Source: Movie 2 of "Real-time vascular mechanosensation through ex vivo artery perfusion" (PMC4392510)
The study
The authors describe a method in which a piece of aorta is dissected from an adult wild-type mouse, loaded with a calcium dye, tied onto a blunt needle, perfused with medium and imaged on an inverted microscope, to follow the responses of intact vessel tissue to fluid flow or to a drug.

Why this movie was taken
It is the acetylcholine (ACh) recording, used as a control for tissue viability; a companion movie shows flow without the drug. ACh (10 µM in DMEM by the methods) is delivered through the perfusion needle after a baseline of at least 15 s; the exact start is not stated for this movie. Left: differential interference contrast. Right: fluorescence of the calcium dye (given as Fluo-2 AM) in pseudocolour, purple lowest and white highest calcium. The two were captured together, about 1 frame per second (1.07 s in the methods). The printed number is time in seconds, 00 to 87. An "ACh" label is present in the last frame but not the first. No scale bar.

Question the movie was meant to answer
Does calcium signal in the artery wall change when acetylcholine is perfused, and if so when, where and for how long?

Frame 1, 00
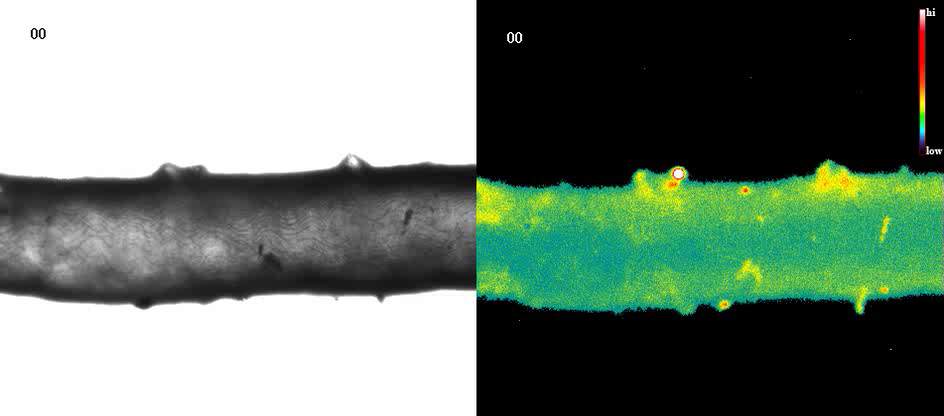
The mouse aorta is a layered tube. Endothelial cells line the lumen, smooth muscle cells and elastic lamellae make up the media, and a loose adventitia covers the outside. The fine wavy striations in the transmitted-light view probably come from elastic or collagen-rich layers, slack in a vessel under little stretch.

In other arteries, ACh binds muscarinic receptors (mainly M3) on the endothelium. Gq and phospholipase C then generate IP3, which releases calcium from the ER, and calcium entry from outside sustains the rise. Calcium–calmodulin activates eNOS, and the nitric oxide produced relaxes the underlying muscle. Delivering ACh through the lumen therefore tests whether the endothelium survived dissection and can still signal.

For now the wall appears to be at rest: no ACh label is shown, and the calcium dye gives a low-to-intermediate signal along the whole segment. The stronger signal toward the margins probably reflects a longer optical path through the curved wall, since a single-wavelength dye also reports thickness and loading. The few intense spots sit mostly on outer tags, possibly cut branches or adventitial remnants, where injured cells may hold high calcium or excess dye. One frame cannot separate these, nor assign the signal to endothelium or muscle.

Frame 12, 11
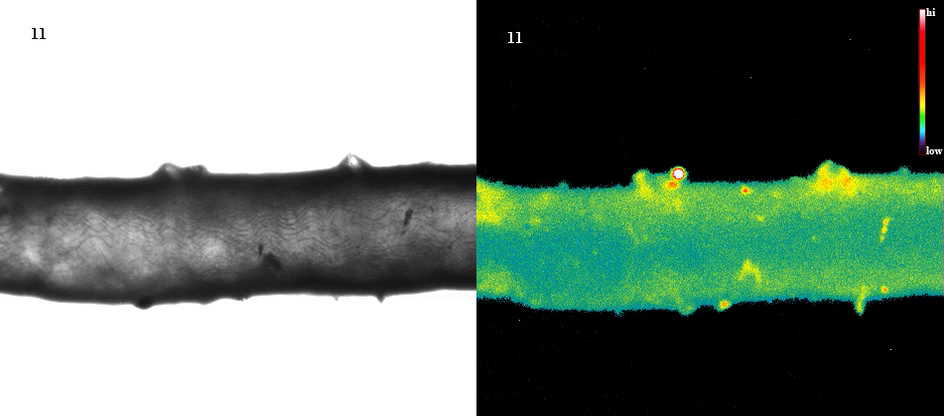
The artery wall stays at rest over these 11 seconds. Calcium signal along the segment holds its low-to-intermediate level, with no patch rising and no wave travelling along or around the vessel beyond frame-to-frame noise. The vessel's outline and wavy striations also hold still, so the smooth muscle is neither visibly contracting nor relaxing.

No ACh label has appeared, and this still falls within the stated baseline of at least 15 s, so the stretch serves as the reference for any later rise. Resting cells probably hold calcium steady by balancing leak and entry against pumping out of the cell and into the ER. Brief events in single cells could still be lost, because this view sums signal through many cells.

The intense spots on the tags are equally constant. That fits trapped dye or persistently calcium-loaded, damaged cells better than cells that are actively oscillating, though steadiness alone cannot tell the first two apart.

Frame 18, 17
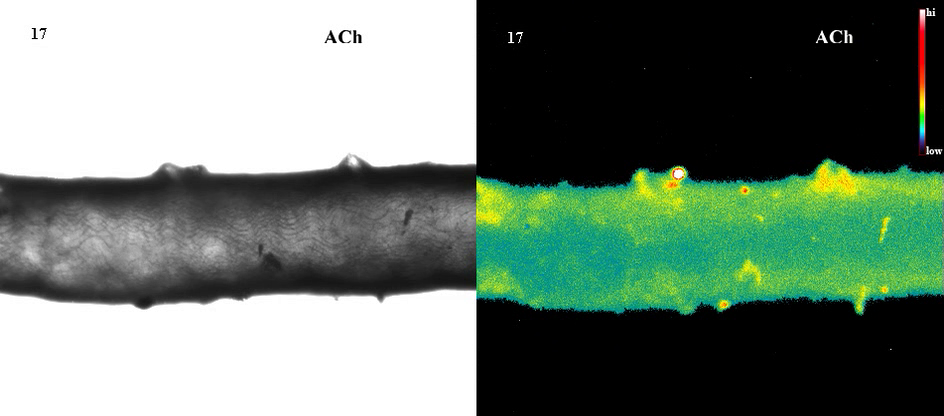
The artery wall has not yet answered the drug. The ACh label comes on at clock 15, yet through clock 17 calcium signal along the segment stays at its baseline level. No patch brightens beyond flicker and no front enters from either end. The vessel's width and wavy striations also hold, so the muscle shows no change in tone.

Two seconds of silence is not evidence of a dead endothelium. The label probably marks the switch of perfusate, and ACh must still clear the needle's dead volume and spread along the lumen. In cultured and intact endothelium, receptor binding to IP3-driven calcium release then typically adds up to a few seconds. A small early rise in the one-cell-thick endothelium could also be hidden under the dye signal of the thicker wall.

The baseline therefore spans about 15 s and is flat, so a later sustained departure would be hard to blame on pre-existing drift.

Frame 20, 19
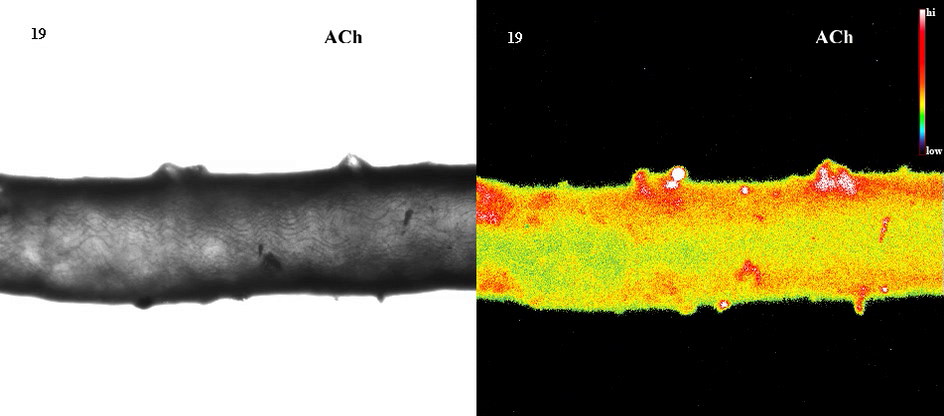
Calcium signal rises across the whole visible artery wall, about 3–4 s after the ACh label appeared. It lifts only slightly at clock 18, then jumps to an intermediate-to-high level by clock 19, far beyond baseline flicker. No front is resolved. Cell-to-cell calcium waves in other endothelia would probably be too slow to cross this segment in a second, so luminal flow more likely delivered ACh to all the cells almost together. The speed fits muscarinic, IP3-driven ER release, presumably in endothelium, though this view cannot exclude muscle.

The margins and tags stay brightest, so the pattern is the baseline one scaled up, probably still shaped by thickness and dye loading. The tags' rise weakens my reading of them as inert trapped dye. But such uniform scaling could also come from a change in illumination or gain, so the later time course matters. Vessel width and striations are unchanged: no relaxation is visible yet.

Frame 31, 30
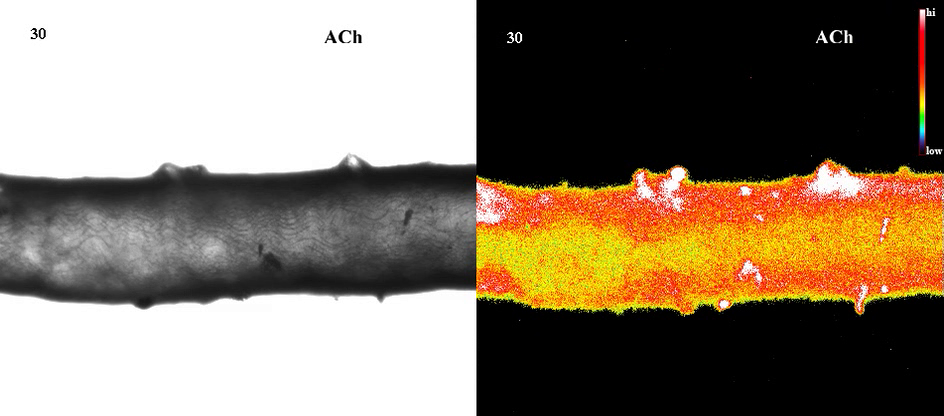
The artery wall completes its calcium rise by clock 20, about 2 s after the first lift, and then holds it. The wall-averaged signal settles at roughly twice baseline on the colour scale along the whole segment and stays there through clock 30, with no clear decline and no patches switching on and off.

In isolated mouse aorta, the muscarinic agonist carbachol gives endothelium a rapid upstroke followed by a sustained plateau (PMC4254096), and calcium entry is thought to support such a plateau while agonist remains. The wall here follows that shape without a resolved sag from the peak, perhaps because many cells are averaged or the dye is near saturation. The tags and parts of the margin are clipped at the top of the scale, so further change there would be hidden.

The climb took three frames, roughly a sixth of the rise at clock 18, two thirds at 19 and all of it at 20. That argues against a single abrupt gain or illumination step, though the nearly uniform scaling means a graded optical change is not excluded. Vessel width and striations stay constant. That does not argue against nitric oxide release, since an aorta not pre-constricted probably has little tone to lose.

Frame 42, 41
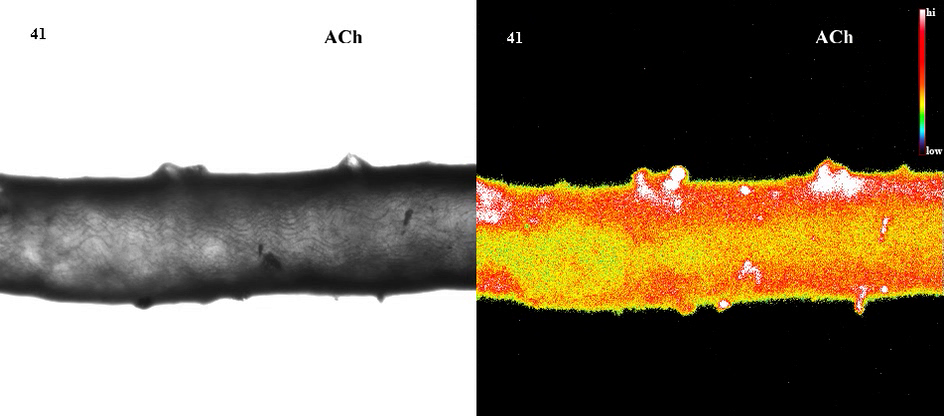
The artery wall keeps its calcium high, about 23 s after the first lift, with no real sag. From clock 30 to 41 the signal averages the same as over the preceding ten seconds, still about twice baseline. Clock 41 itself is a slightly dimmer single frame, a few per cent of the rise below its neighbours at 40 and 42, so it is a flicker and not the start of a decline. No front or oscillating patch appears.

A level this steady suggests that, while ACh stays present, calcium delivery from the ER and from outside is keeping pace with pumping by SERCA and PMCA. Receptor desensitization and store depletion would pull the level down, as would dye bleaching or leakage, so all of these are either slow here or offset. In mouse aortic endothelium, carbachol also produces a sustained plateau, and only 1–2% of wild-type cells oscillate (PMC4254096), which fits the lack of visible oscillation, although this view averages many cells. A steady level does not by itself rule out an optical change.

Vessel width and striations are unchanged, so still no relaxation is visible.

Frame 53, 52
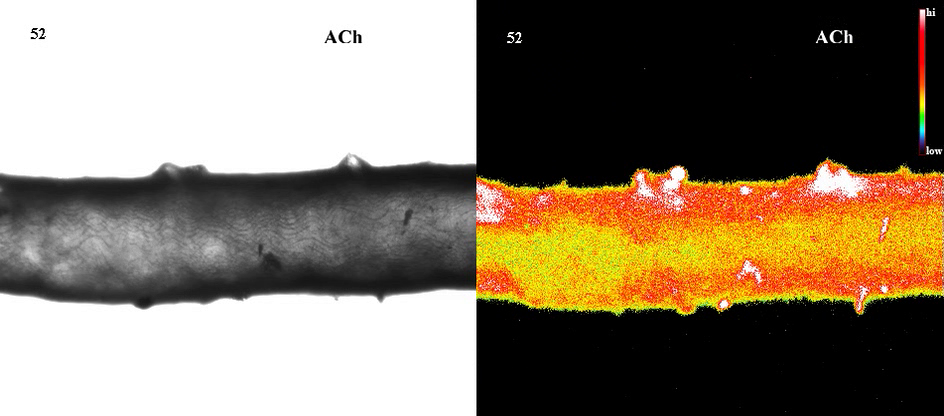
The artery wall holds its calcium on a plateau, about 34 s after the first lift. Between clock 41 and 52 the mid-wall stays in the intermediate-to-high range, well above baseline, and any sag is no larger than the flicker between neighbouring frames. No patch oscillates and no front crosses the segment.

In other endothelia, ER stores alone rarely support a rise this long under continued agonist, so calcium entry is probably now matching removal by SERCA and PMCA. A population average can look this level even if single cells respond at different times or oscillate out of step: in intact rat-size arteries imaged cell by cell, ACh responses differ widely in latency, yet the whole-field average shows one smooth elevation (PMC4836367). The lack of a clear fall also gives no sign of rapid dye bleaching or strong receptor desensitization, though slow versions of either could be hidden. A steady level cannot by itself exclude a gain or illumination change; recovery after washout would be a better test.

Vessel width and striations remain constant, so muscle relaxation is still not visible.

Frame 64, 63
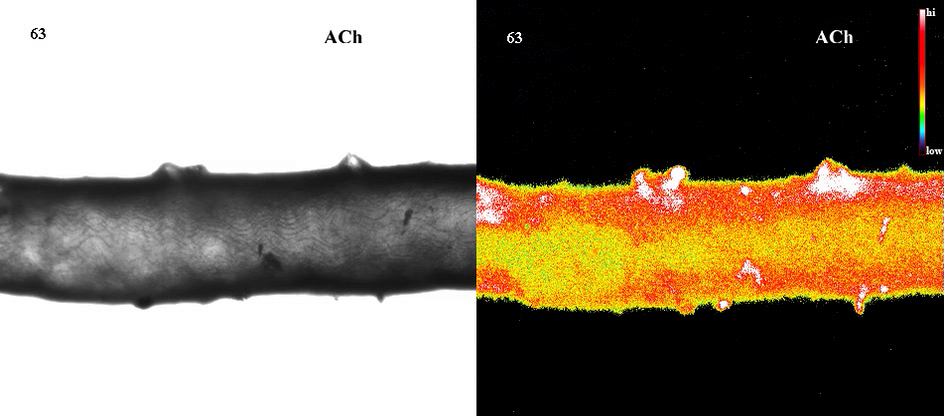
The artery wall stays on its calcium plateau, now about 45 s after the first lift. From clock 52 to 63 the signal remains intermediate-to-high along the whole segment, and any difference is within frame-to-frame flicker. Calcium entry and release therefore probably still balance extrusion and reuptake, with ACh apparently still present.

One rounded mid-wall region keeps a lower signal than its surroundings, with stable borders. It was already the dimmest stretch at rest, and it has risen by the same factor as the rest of the mid-wall, about 2.1 times on the colour scale. Its cells are thus responding in proportion. It also roughly overlies a stretch that transmits more light, so a thinner or less dye-rich wall explains it better than a group of cells failing to respond.

Vessel width and striations are still unchanged. The sustained signal therefore shows no visible mechanical counterpart, and neither nitric oxide output nor muscle calcium can be read from it.

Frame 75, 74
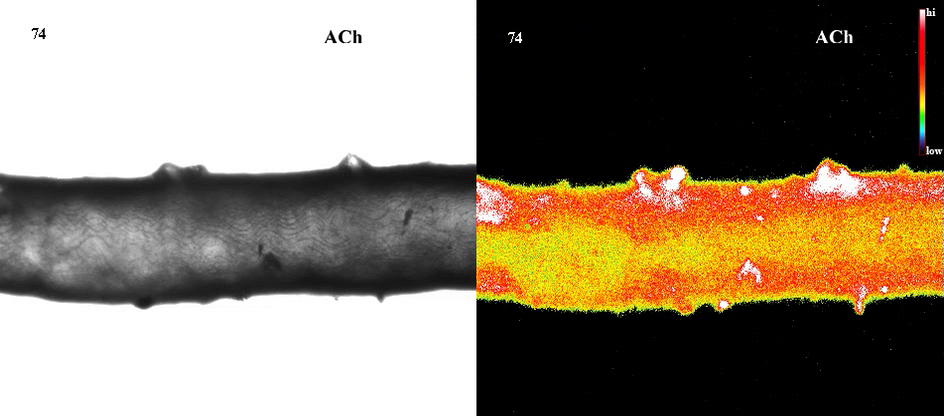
The artery wall was still on its calcium plateau when last independently recorded in this interval, at clock 66, about 48 s after the first lift. From clock 63 to 66 the signal stays near twice baseline along the whole segment, with no recovery and no oscillating patch, so calcium entry and release probably still match removal while ACh remains.

From clock 67 to 74 the fluorescence view adds nothing new: it repeats clock 36 to 43 frame for frame, down to the random noise. Which of the two stretches is in its true place cannot be told from the movie. A steady level, a small decline or a brief oscillation in the wall during these seconds would therefore all go unseen, and the unchanged signal must not be read as evidence that receptors resist desensitization or that the dye resists loss.

The transmitted-light view is not repeated over these seconds. The vessel's width and wavy striations hold there, so the smooth muscle still shows no visible relaxation.

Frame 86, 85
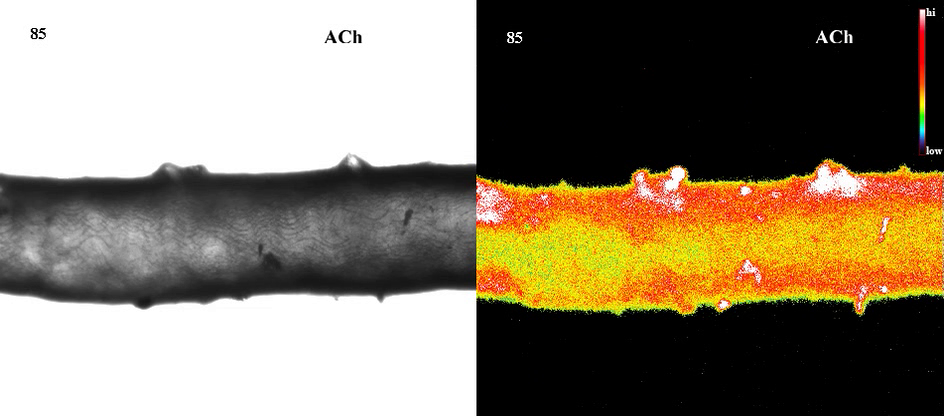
The artery wall still has raised calcium about 67 s after the first lift, now a touch below its earlier plateau. Clock 84 and 85 are the only new fluorescence in this interval, since clock 75 to 83 repeats clock 44 to 52 frame for frame. In these two frames the wall-averaged signal is at or below the lowest level seen since the plateau began, roughly 3–5% of the rise below its mean. The lowering is spread along the mid-wall and margins and is not confined to the rounded, dimmer region.

This is far from a recovery. If it reflects calcium, desensitization or emptying stores may be letting pumping slightly outpace entry and release; slow dye bleaching or leakage would look the same. Its time course cannot be followed, because the preceding 17 s contain no independent calcium signal.

The calcium signal can thus be said to be up, along the whole visible segment, when recording resumes, but not to have been watched continuously. It still cannot be assigned to endothelium rather than muscle. With width and striations unchanged, vasodilation is not demonstrated.

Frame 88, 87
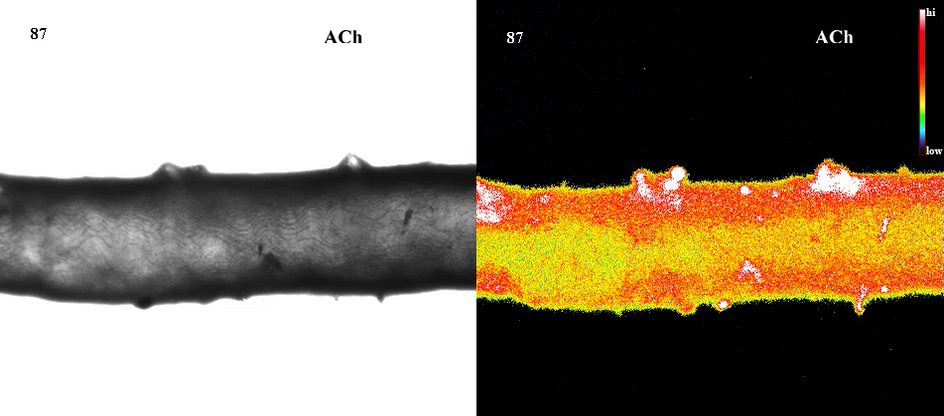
The artery wall ends the recording with its calcium still raised, about 69 s after the first lift. From clock 85 to 87 the signal barely moves, and it stays about 4% of the rise below the earlier plateau. The slight lowering is therefore a small lasting shift over the final frames, not a one-frame flicker, and may be weak desensitization, store emptying or dye loss. Calcium entry and release probably still nearly match removal while ACh remains.

A further alternative is mechanical, because a change in shear stress can itself raise endothelial calcium. In the flow-only companion recording, calcium signal rises about 2 s after flow is marked, peaks a second later and is back at baseline by 5 s. Shear alone could thus contribute to the rapid onset here, but it would not readily explain a rise still present at the end. Vessels and flow rates may differ, so receptor block with atropine, or removal of the endothelium, would test the muscarinic and endothelial steps more directly.

The vessel's width and striations stay unchanged to the end, so the recording supports a viable, responsive wall through its calcium signal alone, with relaxation untested.

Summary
The mouse aorta wall combines endothelium, smooth muscle with elastic layers, and adventitia. In other arteries, ACh activates endothelial muscarinic receptors. IP3 then releases ER calcium, calcium entry sustains the rise, and eNOS-derived nitric oxide relaxes the muscle.

Here the wall rested at a flat, low-to-intermediate calcium signal from clock 0 to 15, when the ACh label appeared. It stayed at baseline through clock 17, probably while drug crossed the needle and lumen. Signal lifted slightly at clock 18, made about two thirds of its rise by 19 and was complete by 20, at roughly twice baseline on the colour scale. No travelling front was resolved. The wall then held a plateau, flat to within a few per cent of the rise through clock 66, with no visible oscillation. Fluorescence from clock 67 to 83 repeats that of clock 36 to 52 frame for frame, so it is not independent evidence. At clock 84 to 87 calcium was still raised, about 4% of the rise below the plateau. Calcium entry and continued release probably balanced pumping, as in the sustained carbachol plateau of mouse aortic endothelium (PMC4254096).

Vessel width and wavy striations never visibly changed, so the movie shows no relaxation. Without pre-constriction, the muscle may have had little tone to lose.

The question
Yes: calcium-dye signal rises after ACh perfusion is marked. It begins about 3 s after the label (clock 18), is unmistakable by 19 and complete by 20. It involves the whole visible wall in nearly equal proportion, with the margins and tags brightest as at baseline. It is still present at clock 87, at least 69 s by the printed clock, but was not recorded continuously because one 17 s stretch appears twice.

The movie answers partly. Onset and location are clear; full duration is unknown without washout, and the responding cell layer is unresolved. In the flow-only companion, the rise is over within about 5 s of the flow label, so shear alone would not readily explain this persistence. The three-frame climb argues against a single gain step, though a graded optical change is not excluded. Viability is supported, but endothelial signalling and dilation are not demonstrated.

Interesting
1. The whole segment rises almost together within about 2–3 s. Endothelial calcium waves of about 17–43 µm/s (PMC3531288, PMC4836367) are probably too slow for this, so fast luminal delivery to many responsive cells is the better explanation; moderate confidence, given one frame per second and no scale bar. Test with faster confocal imaging, a fluorescent tracer in the perfusate, atropine, endothelial removal and a vehicle switch at matched flow.

2. ACh and flow give different time courses: the ACh rise persists, while the companion's flow rise is brief. Continued receptor drive against a rapidly adapting shear response could explain this; moderate confidence, since each is a single recording, each contains repeated fluorescence frames (clock 17 and 19 are identical in the flow movie), and flow settings are not compared. Test with both stimuli in one vessel, with washout and calcium-free perfusate, from the original uncut recording.

3. A rounded mid-wall region keeps lower signal with stable borders. It is already dimmer at rest, rises by the same factor as the rest of the mid-wall, and roughly overlies a more light-transmitting stretch. I favour thinner or less dye-rich wall over a weaker local response, with fairly high confidence. Test with a ratiometric dye and thickness and CD31 staining afterwards.

